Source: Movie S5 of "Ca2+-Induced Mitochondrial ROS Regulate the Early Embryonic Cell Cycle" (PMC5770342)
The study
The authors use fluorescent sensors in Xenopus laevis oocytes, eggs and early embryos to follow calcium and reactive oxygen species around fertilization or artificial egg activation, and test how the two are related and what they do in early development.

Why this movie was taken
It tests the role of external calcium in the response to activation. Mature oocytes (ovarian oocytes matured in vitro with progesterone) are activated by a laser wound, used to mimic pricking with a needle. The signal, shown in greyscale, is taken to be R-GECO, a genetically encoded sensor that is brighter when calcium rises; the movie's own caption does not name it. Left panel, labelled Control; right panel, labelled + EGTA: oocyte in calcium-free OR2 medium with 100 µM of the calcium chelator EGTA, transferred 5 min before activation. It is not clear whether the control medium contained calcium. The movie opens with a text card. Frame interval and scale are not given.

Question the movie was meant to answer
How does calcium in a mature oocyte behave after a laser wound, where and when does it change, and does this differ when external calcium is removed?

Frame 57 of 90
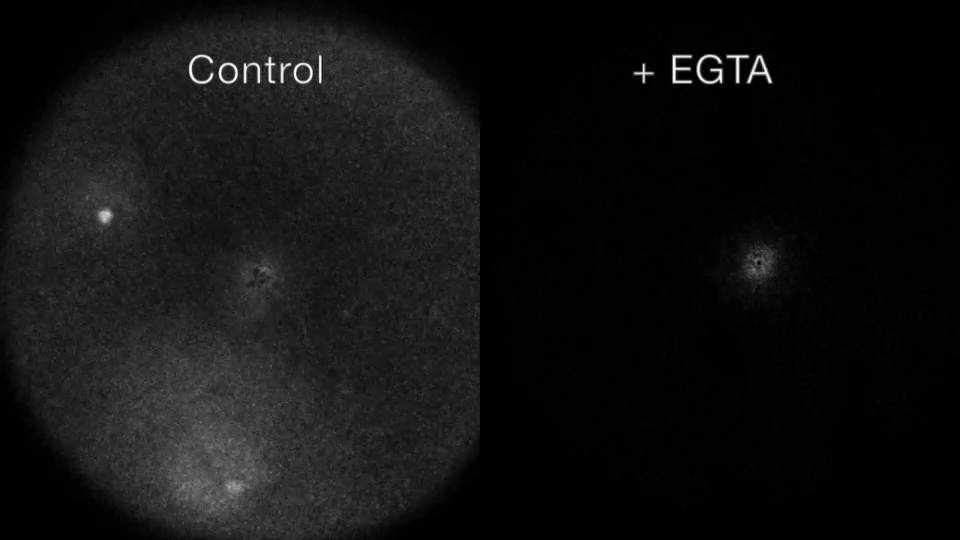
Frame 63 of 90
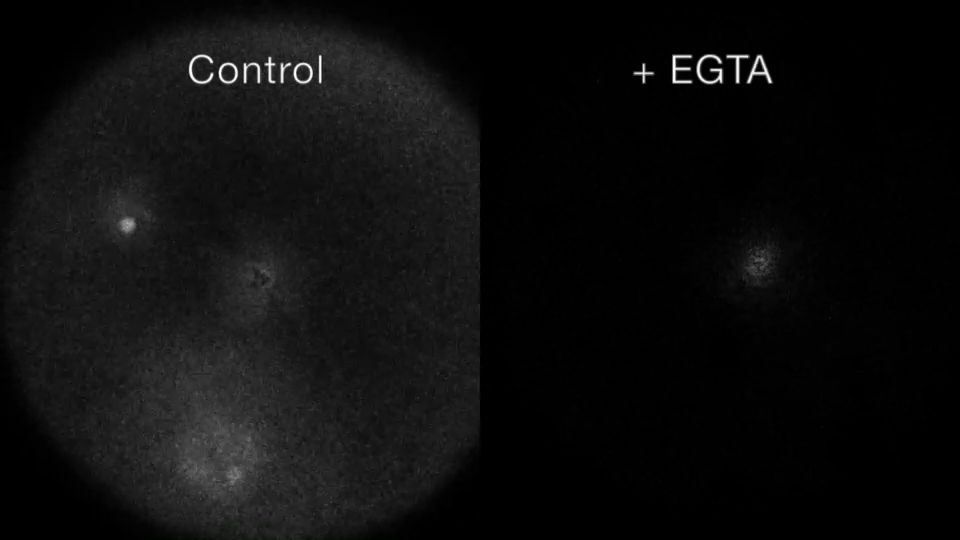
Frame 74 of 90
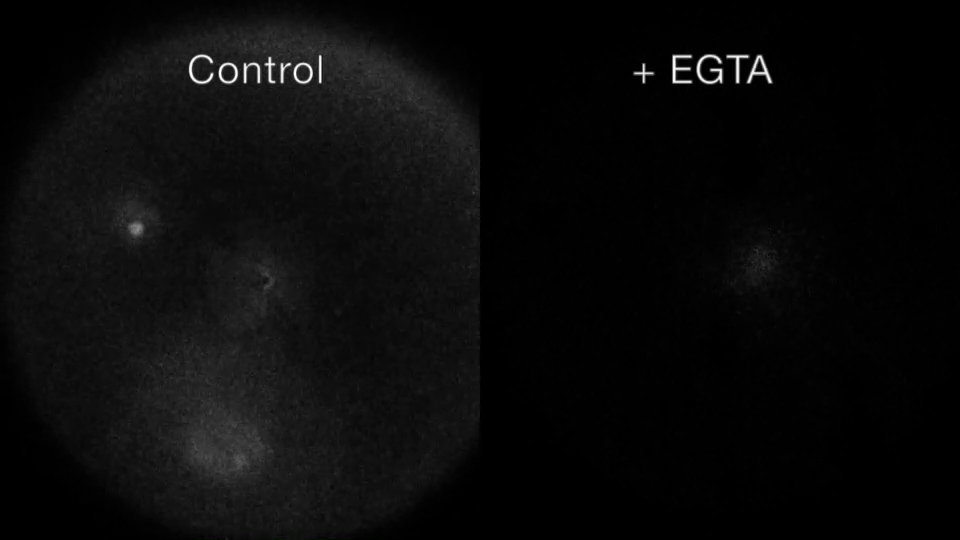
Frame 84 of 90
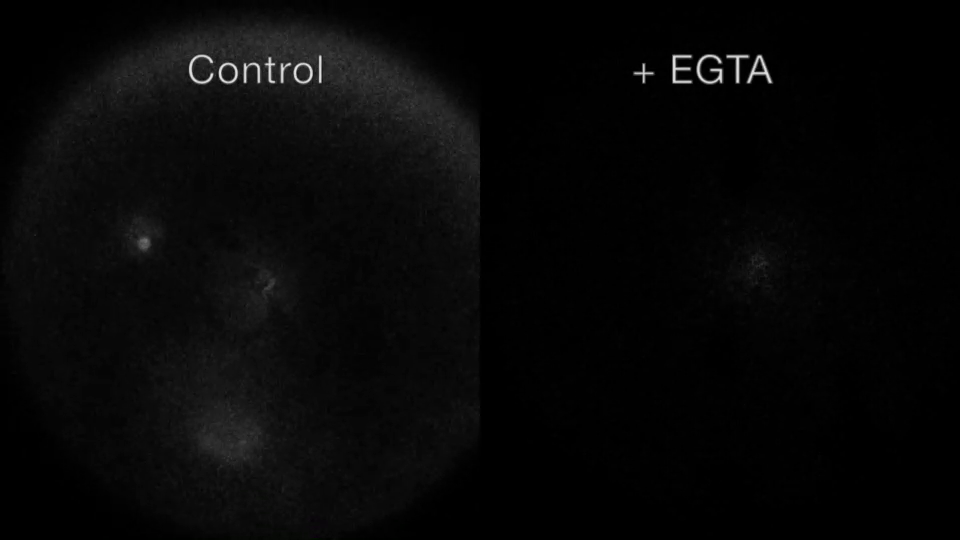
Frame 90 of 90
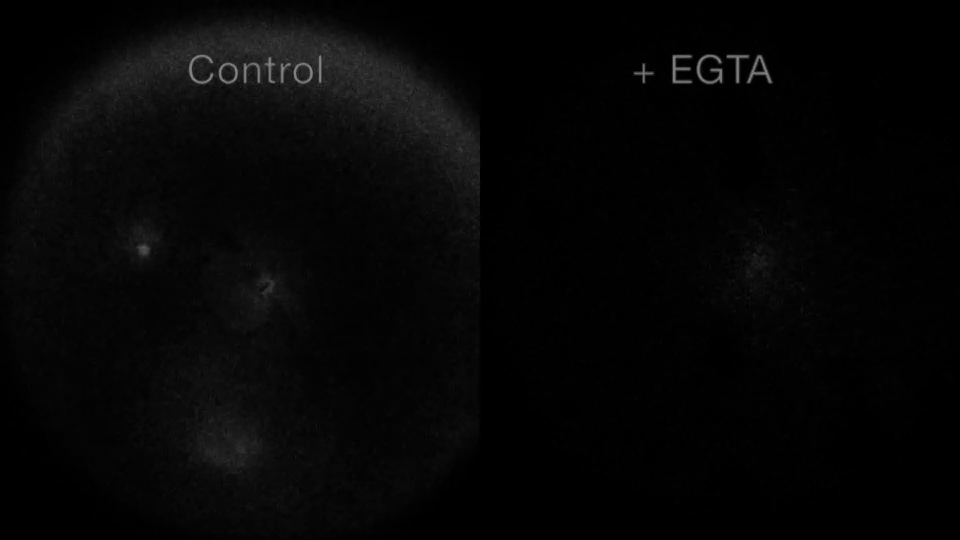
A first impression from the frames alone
The two bouts of cortical movement point to different targets: first the wound, then probably the oval patch. Seen: by eye on the close-ups, the nearer spot travels almost straight at the wound from about frame 57 to 67 and pauses to about 72. It then turns and moves mostly along the bearing of the oval patch, well off the wound. The farther spot also heads for the wound in the first bout. In the second, the oval patch rises slightly toward the wound and then slips back. Allowing for a small late slide shared by wound and oval, the nearer spot's path still misses the wound. Known: calcium drives actomyosin contraction around wounds and, in activated eggs, toward the animal pole. Inference: one oocyte may run both in sequence, a wound-centred pull and then a pole-directed one, rather than a single contraction that pauses. The notes saw the pause and the off-target path, but not the turn.

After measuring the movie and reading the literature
Egg-surface spot turns, but not toward a target
In one laser-wounded frog oocyte a bright surface spot really does pause and change course, but the whole surface was pulling inward in two bouts while also sliding, and the late patch it seemed to head for was itself moving, so that patch is not its target.

What is missing comes first. The claim of two targets needs a wound-free activated oocyte and an independent measure of whole-cell sliding. The ionophore movie could not be tracked well enough, and nothing in S5 fixes the slide, so the second target can be tested only indirectly.

The turn is real, for one spot in one oocyte. It moves at 21 degrees in frames 57-67 (wound bearing 21.5), creeps in 67-73, moves at 58 degrees in 73-81 and straight down in 81-89; the oval's bearing stays at 64-66 degrees. It points loosely at the oval for a few real frames, then misses it.

One spot cannot define a target, so I tracked the fine texture of the whole surface, checked against a synthetic contraction and duplicate frames. Bout 1 converges 21 pixels to the right of the wound. Contraction then nearly stops, and resumes at half strength around (271,345), about 68 pixels below the wound but roughly 100 short of the oval. The oval is itself carried toward the wound, then slides down with the spot once contraction has ended. It does not behave as a target.

Is the shifted centre real? A downward slide begins in the pause and dominates the last frames. Subtracting the full late slide puts the bout-2 centre back at the wound. But weaker corrections do not: half strength leaves it 35 pixels below, the pause field 43, the wound's own motion 34, and full subtraction without the oval region (284,292). Some late motion may be relaxation. I therefore give about even odds to one wound- or centre-directed pull plus slide, and about a third to a true shift to an unidentified place. Because the wound lies near the middle of the view, rounding-up of the cell is also possible. Slip, rotation and actomyosin are inferred, not seen.

Other oocytes: a two-bout course with a pause appears in 2 of 3 tracked wounded controls (S5, S6); S3 shows one strong bout and a weak tail. In S6 the centre also moves between bouts, from (248,280) to (266,217), but upward and not to its bright patch. That counts against the patch as target, and also against exact wound-centring.

The source paper uses S5 only for the calcium wave; Figures 2 and 3 and the supplement text report no surface movement. Cortical flow to wounds (PMC10918254) and calcium-triggered cortical contraction and gravitational rotation (PMC4227238) are known. What may be new is only the two-bout rhythm, in two oocytes.

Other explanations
1. The contraction centre truly moves between bouts, by some tens of pixels, to no identified landmark: about 35%. For: raw S5 centre moves from (283,278) to (271,345), robust to leaving out spot, oval or wound; 30-45 px survives most slide corrections; S6 also moves, from (248,280) [61-69] to (266,217) [73-81], so 2 of 2 two-bout oocytes shift. Against: full late-slide subtraction removes it in S5; S6 has no contraction-free epoch after its second bout, so its slide cannot be measured; the shift is down in S5 and up in S6.
2. Second bout aimed at the oval patch / pole (first reader): about 3%. Against: every S5 bout-2 fit that is well determined stops about 80 px or more short of the oval (y about 440-460); the oval moves toward the wound in bout 2 and keeps its distance from the spot in 81-89; S6's second centre is not at its patch. The oval being the pole is untested.
3. Change of cell shape or focal depth (rounding-up), which would also converge near the view centre: about 10%. For: the wound sits close to the disc centre (fit (256,279) at frame 59), so wound- and centre-directed flow cannot be separated. Against: a pause and second bout need two such changes.
4. Tracking noise, duplicate frames or fading as the cause of the turn: about 2%; controls in a check argue against it.

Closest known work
PMC10918254 (opened by passages), nearest: wounding in Xenopus embryos and activated eggs gives a closing F-actin ring and cortical flow toward the wound, and cites earlier oocyte work. Same: surface swept toward the wound. Differs: F-actin imaging, embryos; passages seen describe no two-bout time course over the egg.
PMC4227238 (opened by passages), review: the calcium transient at activation triggers cortical contraction; it also lists gravitational rotation and a later surface contraction wave starting at the animal pole. Same: known kinds that could supply both the contraction and the slide. Differs: no wound comparison, no bouts in the passages seen.
Not opened, abstract openings only: PMC11121189 (overactivated Xenopus eggs, fast irreversible cortical contraction), PMC5636809 and PMC6264906 (starfish oocyte contraction waves).
Left as new: only the pause-separated two bouts in wounded mature oocytes (2 of 3), not found in the few searches made.

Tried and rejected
First trackings failed through wrong seeds or gave no output. Gaussian fits of oval and spot were unstable; replaced by threshold centroids, the oval's inner dot and dense tracking. Disc-circle fits broke down after about frame 63 and were not used beyond frame 59. The first S6 fit used a wrong wound position; redone with (270,251) in checks. Rigid rotation about the wound rejected (oval lacks the sideways motion); simple rolling of a sphere does not fit (wound moves least). Ionophore tracking too noisy for the wound-free test. A statement in my first draft that small outward structure was unchanged had no measurement and is withdrawn; so is the draft's stronger claim that slide correction settles the centre at the wound.

